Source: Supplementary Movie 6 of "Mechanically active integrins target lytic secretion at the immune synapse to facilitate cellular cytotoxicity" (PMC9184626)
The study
The authors use mouse cytotoxic T lymphocytes (CTLs) carrying the OT-1 T-cell receptor (TCR) to study mechanical forces at the immune synapse, the contact with a target or stimulatory surface, and their relation to the release of lytic granules.

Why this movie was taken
It is the control for a film of CTLs depleted of talin, a protein linking integrins to F-actin. These OT-1 Cas9 CTLs express a nontargeting guide RNA (label NT CR). They are on glass carrying two DNA-hairpin tension probes (MTPs), which fluoresce when a force of about 4.7 pN or more opens the hairpin. Left panel: interference reflection microscopy (IRM), in which close contact with the glass generally looks dark. Middle: ICAM-MTP (Cy3B), reporting pulling on ICAM-1, ligand of the integrin LFA-1. Right: pMHC-MTP (Atto647N), reporting pulling on the peptide-MHC ligand of the TCR. All panels are greyscale. Clock in MM:SS, 00:00 to 13:40, one frame every 20 s; scale bar 8 µm.

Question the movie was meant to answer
In control CTLs, is there pulling on each of the two ligands, and where under the cell and when does each signal appear or change?

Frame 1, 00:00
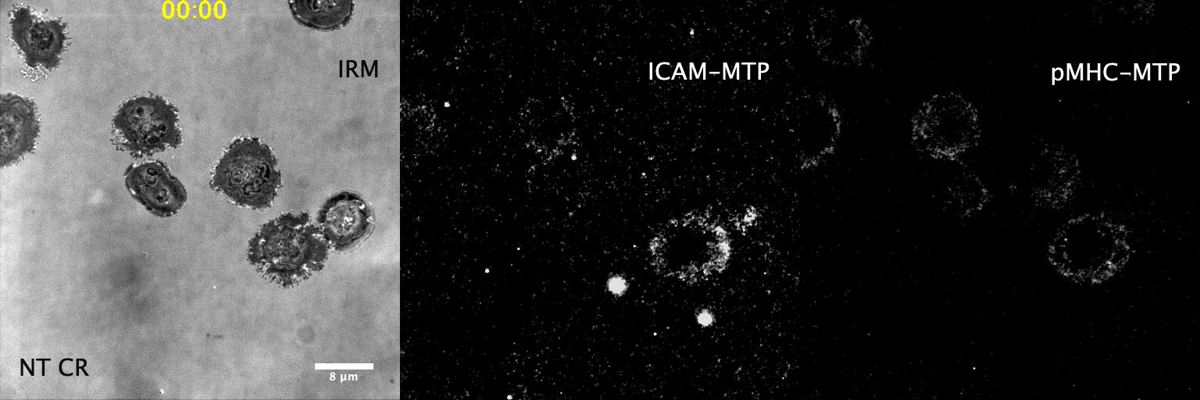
Mouse OT-1 CTLs are forming immune synapses on glass that stands in for a target cell. Their TCRs bind pMHC, while the integrin LFA-1 binds ICAM-1. From other work, TCR signalling drives actin-based spreading and activates LFA-1. Talin couples LFA-1 to F-actin, so retrograde actin flow and myosin can load the integrin, and lytic granules are later delivered to the synapse. Each hairpin probe reports its own ligand being pulled at about 4.7 pN or more. Dim areas could therefore mean bound but weakly loaded receptors, or no binding at all. These control cells retain talin, so they set the baseline for the depletion.

At 00:00 engagement is already under way: most cells have broad dark IRM footprints with ragged margins, suggesting active protrusion, while one has a bright centre and looks less closely attached. TCR pulling is present under most of the cells, mainly as peripheral rings or arcs around a dimmer centre. LFA-1 pulling is much less even. One well-spread cell has a strong ICAM-MTP ring that broadly matches its pMHC-MTP ring. A small ICAM-MTP patch lies under the pale centre of its poorly attached neighbour, where pMHC-MTP is not detectable; other cells show only faint traces. In other T cells early LFA-1 force also sits at the contact centre (PMC8880789), so this cell may have just landed. The two bright ICAM-MTP discs lie away from any cell, so they do not report cell pulling.

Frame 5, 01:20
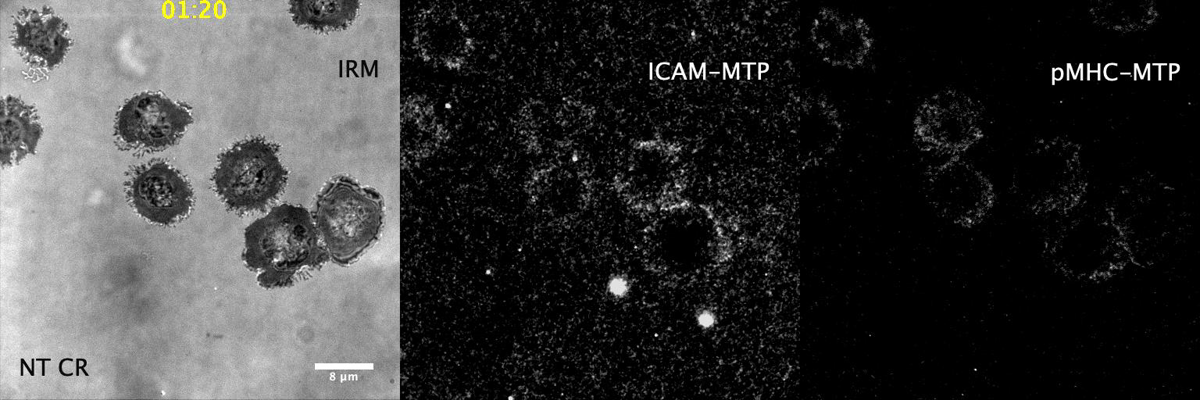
The CTLs are still building synapses, and LFA-1 pulling is spreading to more cells. The loosely attached cell nearly doubles its contact, from about 54 to 102 µm² in 40 s, then slows, probably by actin-driven protrusion. The ICAM-MTP patch under its centre breaks up toward the edge it shares with the large cell and is nearly gone by 01:20, while pMHC-MTP stays very faint under it. Its first recorded load is therefore on LFA-1, without detectable TCR load, though near the shared edge the large cell may contribute. The neighbouring oval cell also flattens, from about 59 to 79 µm² in 40 s, and gains a clearer TCR-pulling arc along its outer edge.

Two outlying cells flare in ICAM-MTP between 00:20 and 01:00, one as a clear ring, and a ring emerges under the central cell by 01:20. The central cell already showed TCR pulling at 00:00, so its order fits TCR signalling activating LFA-1, with talin then linking it to flowing actin, but neither step is visible here. The first strong LFA-1 ring keeps its dim centre but weakens. A background jump after 00:00 suggests a display change, yet the ring keeps fading to 00:40 under steady background, so some load is probably lost.

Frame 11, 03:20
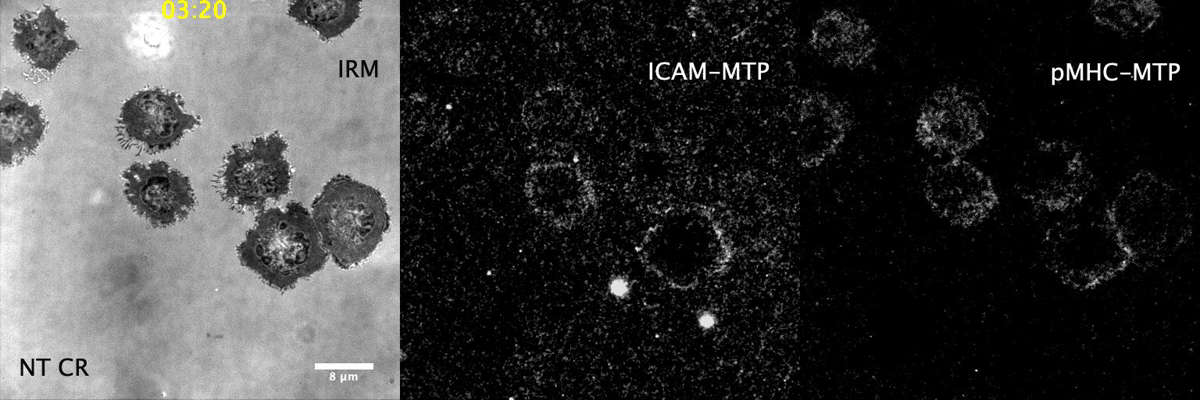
The CTLs are switching LFA-1 pulling on and off cell by cell, and where it falls their TCR pulling moves inward. The central cell's ICAM-MTP ring peaks at 01:40–02:00, fades from 02:20 and is nearly gone at 03:20. Its pMHC-MTP ring strengthens at 02:00–02:40, then weakens at the rim while signal remains on one side of the interior. Over the same period its margin frays, with bright gaps and thin strands in IRM, then pushes out a new lobe. Integrin links may be unloading as the edge retracts and remodels; LFA-1 could remain bound below threshold. An outlying cell loses its LFA-1 ring by about 02:00, and its TCR signal fills from a ring across the whole contact at the same time.

Meanwhile the formerly oval, smaller neighbour, already pulling through TCR, gains a clear ICAM-MTP ring that peaks near 02:40. Because LFA-1 changes run in opposite directions, display scaling alone cannot explain them. The pMHC-MTP panel is brightening even over bare glass, so TCR changes are safer read by place than by strength.

The formerly loose cell settles into an evenly dark, close contact and gains a faint TCR-pulling ring by about 03:00, after its early central LFA-1 patch has gone.

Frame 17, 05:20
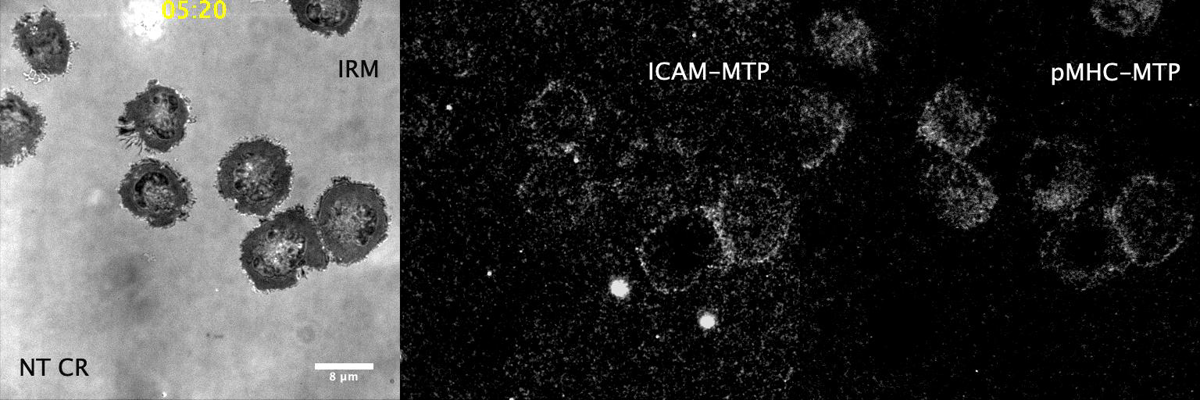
The formerly loose CTL now builds a peripheral LFA-1 ring to match its TCR ring. Its ICAM-MTP signal rises at the rim by about 04:40 and forms a clear ring by 05:20, while its pMHC-MTP ring, faint since about 03:00, strengthens relative to other cells. Its recorded sequence is a brief central LFA-1 patch, rapid spreading, a TCR ring, then an LFA-1 ring. The later steps fit TCR signalling reinforcing LFA-1 for talin to couple to actin flow, but the early patch shows that its integrin load did not simply wait for detectable TCR pulling. Where it abuts the large cell, both signals are strong, but the touching edges cannot be assigned confidently to one cell.

LFA-1 pulling elsewhere remains transient. The smaller neighbour's ring fades from about 03:40 to 04:40 although its contact stays close, and its TCR pulling spreads from a rim to fill the interior, repeating the inward shift of other cells that lost their LFA-1 ring. The cell above it regains a clearer LFA-1 ring by 05:20.

The central cell re-spreads from a frayed shape into a smooth, round footprint by about 04:20. Its TCR pulling gathers in an off-centre inner patch, while LFA-1 pulling recovers only faintly, so spreading alone does not restore strong integrin load.

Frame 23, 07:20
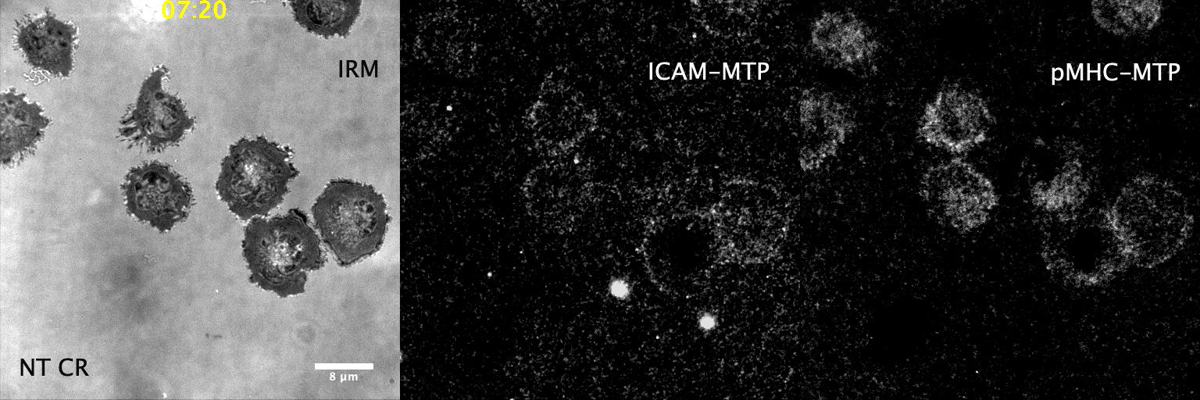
The CTLs keep pulling through their TCRs while LFA-1 load dips. The large cell's ICAM-MTP ring thins and becomes patchy, lowest near 07:00, yet its pMHC-MTP ring persists around an empty centre. Its formerly loose neighbour also loses some of its sharp LFA-1 rim at about 07:00, leaving more diffuse ICAM-MTP signal. Both contacts stay broad, so detachment does not explain the dip; talin links may be slipping, or load may be spread below threshold. The large cell's ICAM-MTP centre has looked darker than bare glass since 00:20, so local probe loss cannot be excluded. The same area is pale in IRM, so the membrane may also stand farther from the glass there.

The cell above the smaller neighbour shows a briefer burst: a tight LFA-1 ring peaks around 05:40–06:00, with strong TCR pulling along its fringed edge, then fades by 06:20. It extends and retracts one lobe, then pushes out another by 07:20 without comparable integrin load, so protrusion alone does not predict it.

The smaller neighbour's TCR pulling now fills its contact with little LFA-1 signal, and the central cell keeps its off-centre TCR patch. The whole pMHC-MTP panel keeps brightening, so these signals need not mean rising force.

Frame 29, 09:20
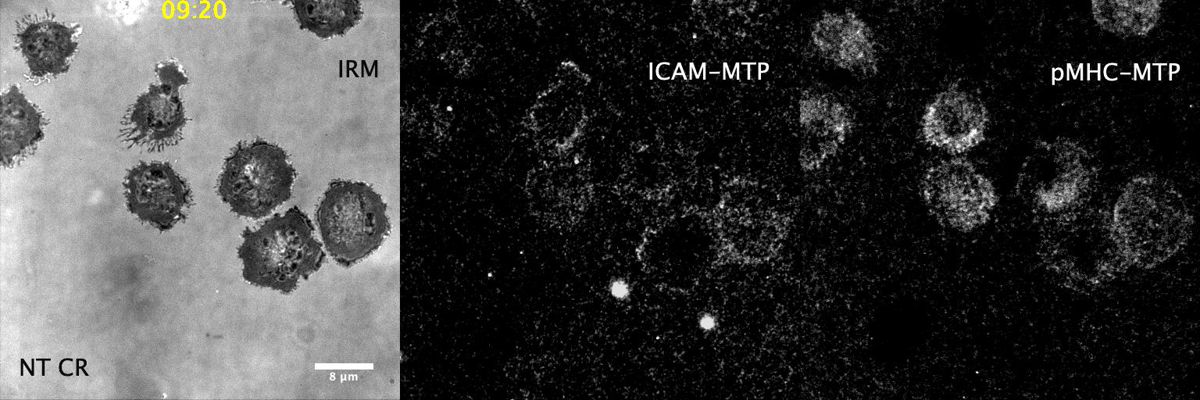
The lobe-forming CTL above the smaller neighbour now separates its two pulling systems in space. It retracts its earlier lobe and broadens at the front by about 08:20, then from 09:00 pushes out a new lobe that narrows to a neck by 09:20. ICAM-MTP signal outlines this lobe, brightest at its tip, and a second bright arc marks the opposite, rear edge facing the smaller neighbour. pMHC-MTP signal stays under the cell body as a ring, strongest along the rear, and is absent from the lobe. LFA-1 can therefore pull where TCR pulling is not detectable, probably by gripping the glass at both ends as actin drives the front forward. The earlier lobe carried no comparable load at 07:20, so the link is not obligatory. Thin strands at the trailing margin may be retraction fibres.

The large cell's LFA-1 decline was not steady: its rim sharpens at 08:00–08:40, then becomes patchy again. Its pMHC-MTP ring fades as its margin turns angular while other cells' signals rise, so TCR load also falls there.

The central cell keeps its off-centre TCR patch and adds a faint peripheral arc. The smaller neighbour still pulls mainly through TCRs.

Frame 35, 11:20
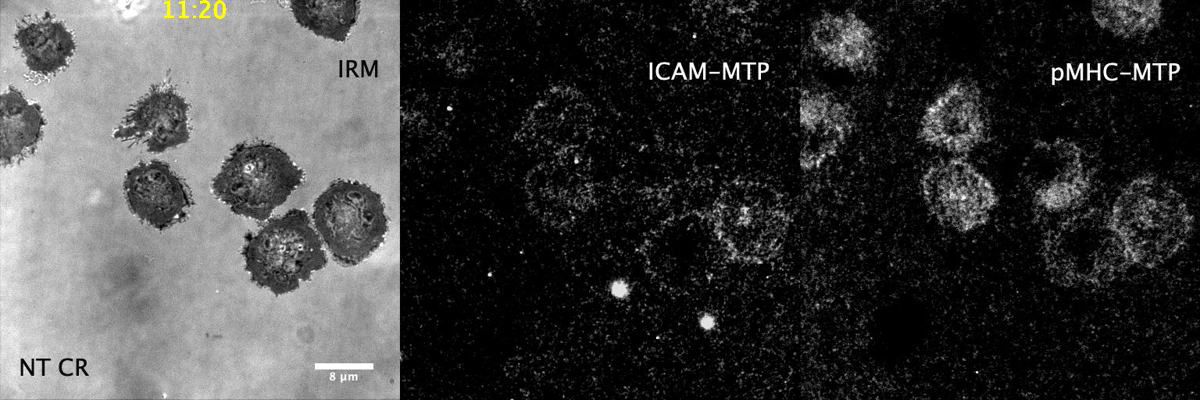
The lobe-forming CTL withdraws its cytoplasm from the lobe while LFA-1 still carries load at a tip that stays put. From 09:20 to 10:20 the tip hardly moves, but the neck behind it thins from about 3 to 1 µm, and by 10:40 only a strand remains, probably a retraction fibre. ICAM-MTP signal marks the tip until about 10:20, then fades, with almost no pMHC-MTP there. A fixed, loaded tip on a thinning neck suggests that integrin adhesions are now resisting retraction rather than driving advance. From 10:40 the cell re-spreads on its opposite side, without an equally sharp LFA-1 edge, while TCR pulling persists under its body.

The formerly loose cell reloads LFA-1. Its ICAM-MTP rim sharpens from about 10:20, and bright spots appear near its centre and persist. The spots suggest local integrin pulling inside the ring, although trapped or damaged probe could look similar; they do not show granule release.

The large cell regains a clearer TCR-pulling ring around 10:40–11:00, while its LFA-1 rim only fluctuates. The central cell turns angular yet keeps its off-centre TCR patch, and the smaller neighbour still pulls mainly through TCRs.

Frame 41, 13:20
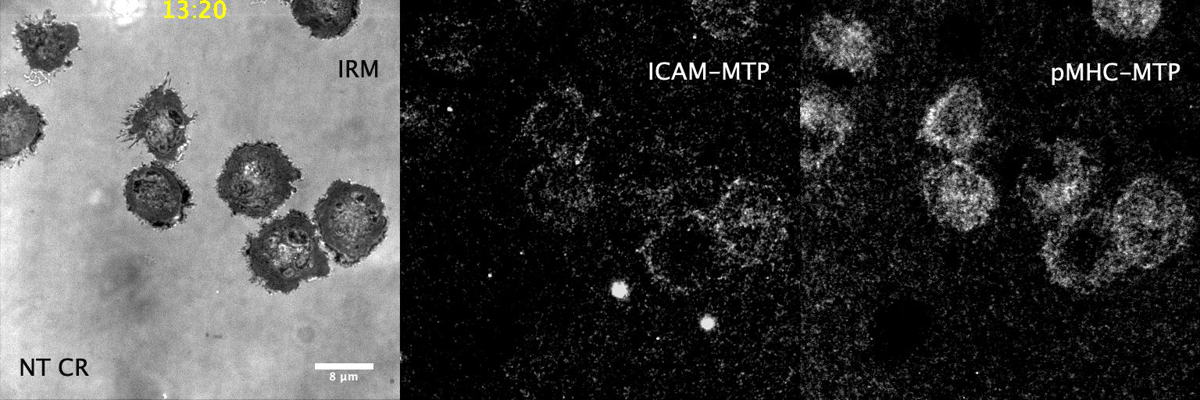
The large and formerly loose CTLs shift LFA-1 load in opposite directions while both keep close contact and TCR pulling. The formerly loose cell's ICAM-MTP rim peaks around 12:00, then becomes diffuse; its central spots weaken from 12:20, partly return at 13:00, and weaken again. This waxing and waning makes permanently damaged probe a less likely explanation for the spots and fits local integrin pulling, probably through talin links that load and slip.

The large cell's LFA-1 rim sharpens from 12:40, and its pMHC-MTP ring is clearer by 13:20, so both receptors again pull around a weakly loaded centre. In other CTLs actin thins at the synapse centre (PMC4448150), which could explain this pattern, but actin is not imaged. This centre is also the palest part of its IRM footprint, so looser contact could contribute.

The central cell rounds up from its angular shape yet keeps its off-centre TCR patch; the side without TCR load overlies a similar pale IRM spot.

The lobe-forming cell remains fringed, with sustained TCR pulling. It puts out a small side lobe around 12:40, withdraws most of it by 13:20, and its LFA-1 outline strengthens as its rear approaches the smaller neighbour.

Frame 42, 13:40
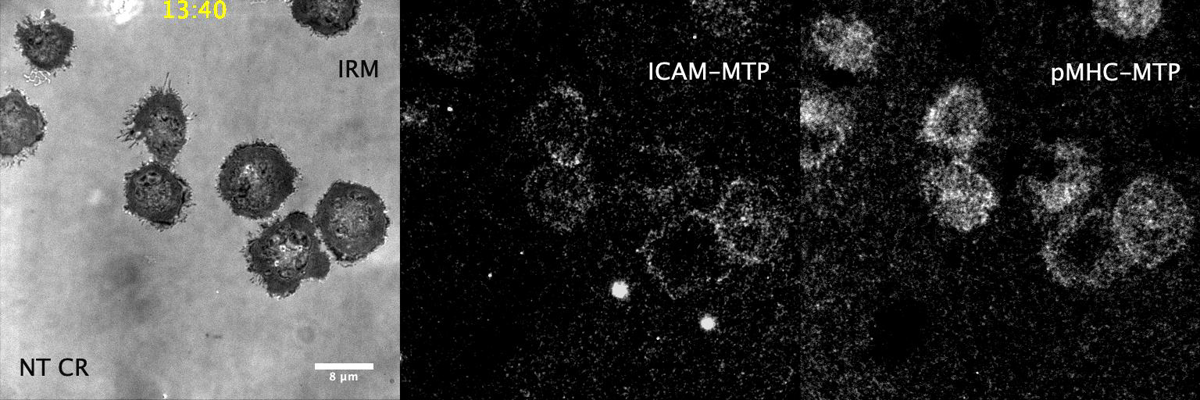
The CTLs remain engaged and under load at the end of the film, and the clearest change in these 20 s is in the lobe-forming cell. Its rear margin meets the smaller neighbour, and ICAM-MTP signal is bright both there and at its front, so it again loads LFA-1 at opposite ends while TCR pulling stays under its body. The load at the junction cannot be assigned confidently to one cell. The central cell fills the notches in its edge, while the large cell keeps two broad lobes with a cleft between them, so actin probably still remodels the edges of established contacts. The large cell's LFA-1 and TCR rings persist around a weakly loaded centre. The formerly loose cell shows an ICAM-MTP rim and central spots again, but one frame cannot separate reloading from flicker.

Across this control film, CTLs pull on both ligands with different patterns. LFA-1 load is mostly peripheral and comes and goes within minutes. TCR load is more continuous, but in several cells it moves from rings into the contact interior, often as the LFA-1 ring fades; the large cell keeps a ring. Contact often outlasts LFA-1 load, which fits intermittent coupling to actin, but talin's role needs the depleted cells, and granule release is not reported here.

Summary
CTLs form an immune synapse by spreading on the glass and pulling on pMHC through the TCR and on ICAM-1 through LFA-1. From other work, TCR signalling activates LFA-1, and talin links it to flowing actin. At 00:00 most cells are already in close contact and pulling through TCRs, but only one has a strong LFA-1 ring. One loosely attached cell starts with a small LFA-1 patch under its centre, nearly doubles its contact in 40 s, gains a faint TCR ring by about 03:00 and an LFA-1 rim by 05:20. The central cell's LFA-1 ring peaks at 01:40–02:00 and nearly vanishes by 03:20, while its TCR pulling moves from a ring to an off-centre inner patch by 05:20. An outlying cell and the smaller neighbour likewise lose LFA-1 rings as TCR pulling moves inward. A lobe pushed out by 09:20 carries LFA-1 load at its tip, which stays fixed until 10:20 while the neck thins. The formerly loose cell's LFA-1 rim sharpens from 10:20, with bright central spots that wax and wane. At 13:40 the cells remain attached, with TCR load still widespread and LFA-1 load uneven, probably because integrin–actin coupling is intermittent.

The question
Yes: control CTLs pull on both ligands. LFA-1 pulling forms mainly peripheral rings that rise and fall within minutes, differently in each cell (00:00, 03:20, 07:20, 11:20). TCR pulling is more continuous, as rings early and, in several cells, broader or inner patches from about 02:00 to 05:20 onward; the large cell keeps a ring. The movie answers presence and location clearly, but timing only partly. Most cells had landed before filming. Two are caught spreading: the oval cell shows TCR pulling before its LFA-1 ring, whereas the loose cell shows central LFA-1 load before detectable TCR pulling, so one fixed order is not supported. ICAM-MTP background jumps after 00:00 and then falls, while pMHC-MTP brightens steadily even over bare glass, so slow intensity trends do not measure force. Dim areas may hold weakly loaded receptors. Talin's role needs the depleted cells, and granule release is not reported.

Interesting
The central cell keeps an off-centre TCR-pulling patch from 05:20 to 13:40 through several shape changes. Its unloaded side overlies a pale IRM spot, so the membrane may be lifted there; alternatively the patch could mark a stable actin or centrosome-linked domain. I am confident it persists, but unsure of its cause; imaging the centrosome, F-actin and a granule-fusion reporter with pMHC-MTP would test this.

The formerly loose cell shows ICAM-MTP spots inside its ring, with pMHC-MTP also brighter nearby at 11:20 and 13:40. Both receptors might pull on shared protrusions, but channel crosstalk or trapped probe could mimic this. My confidence is moderate to low; single-probe surfaces and non-opening hairpins would discriminate.

The large cell's ICAM-MTP centre is darker than bare glass from 00:20, most strongly early and less so by the end, over an area that is pale in IRM. The cell may have removed or degraded probe there, or the darkness may be optical. I am unsure; an always-on reference dye on the probe, followed after cell detachment, would show whether probe is lost.

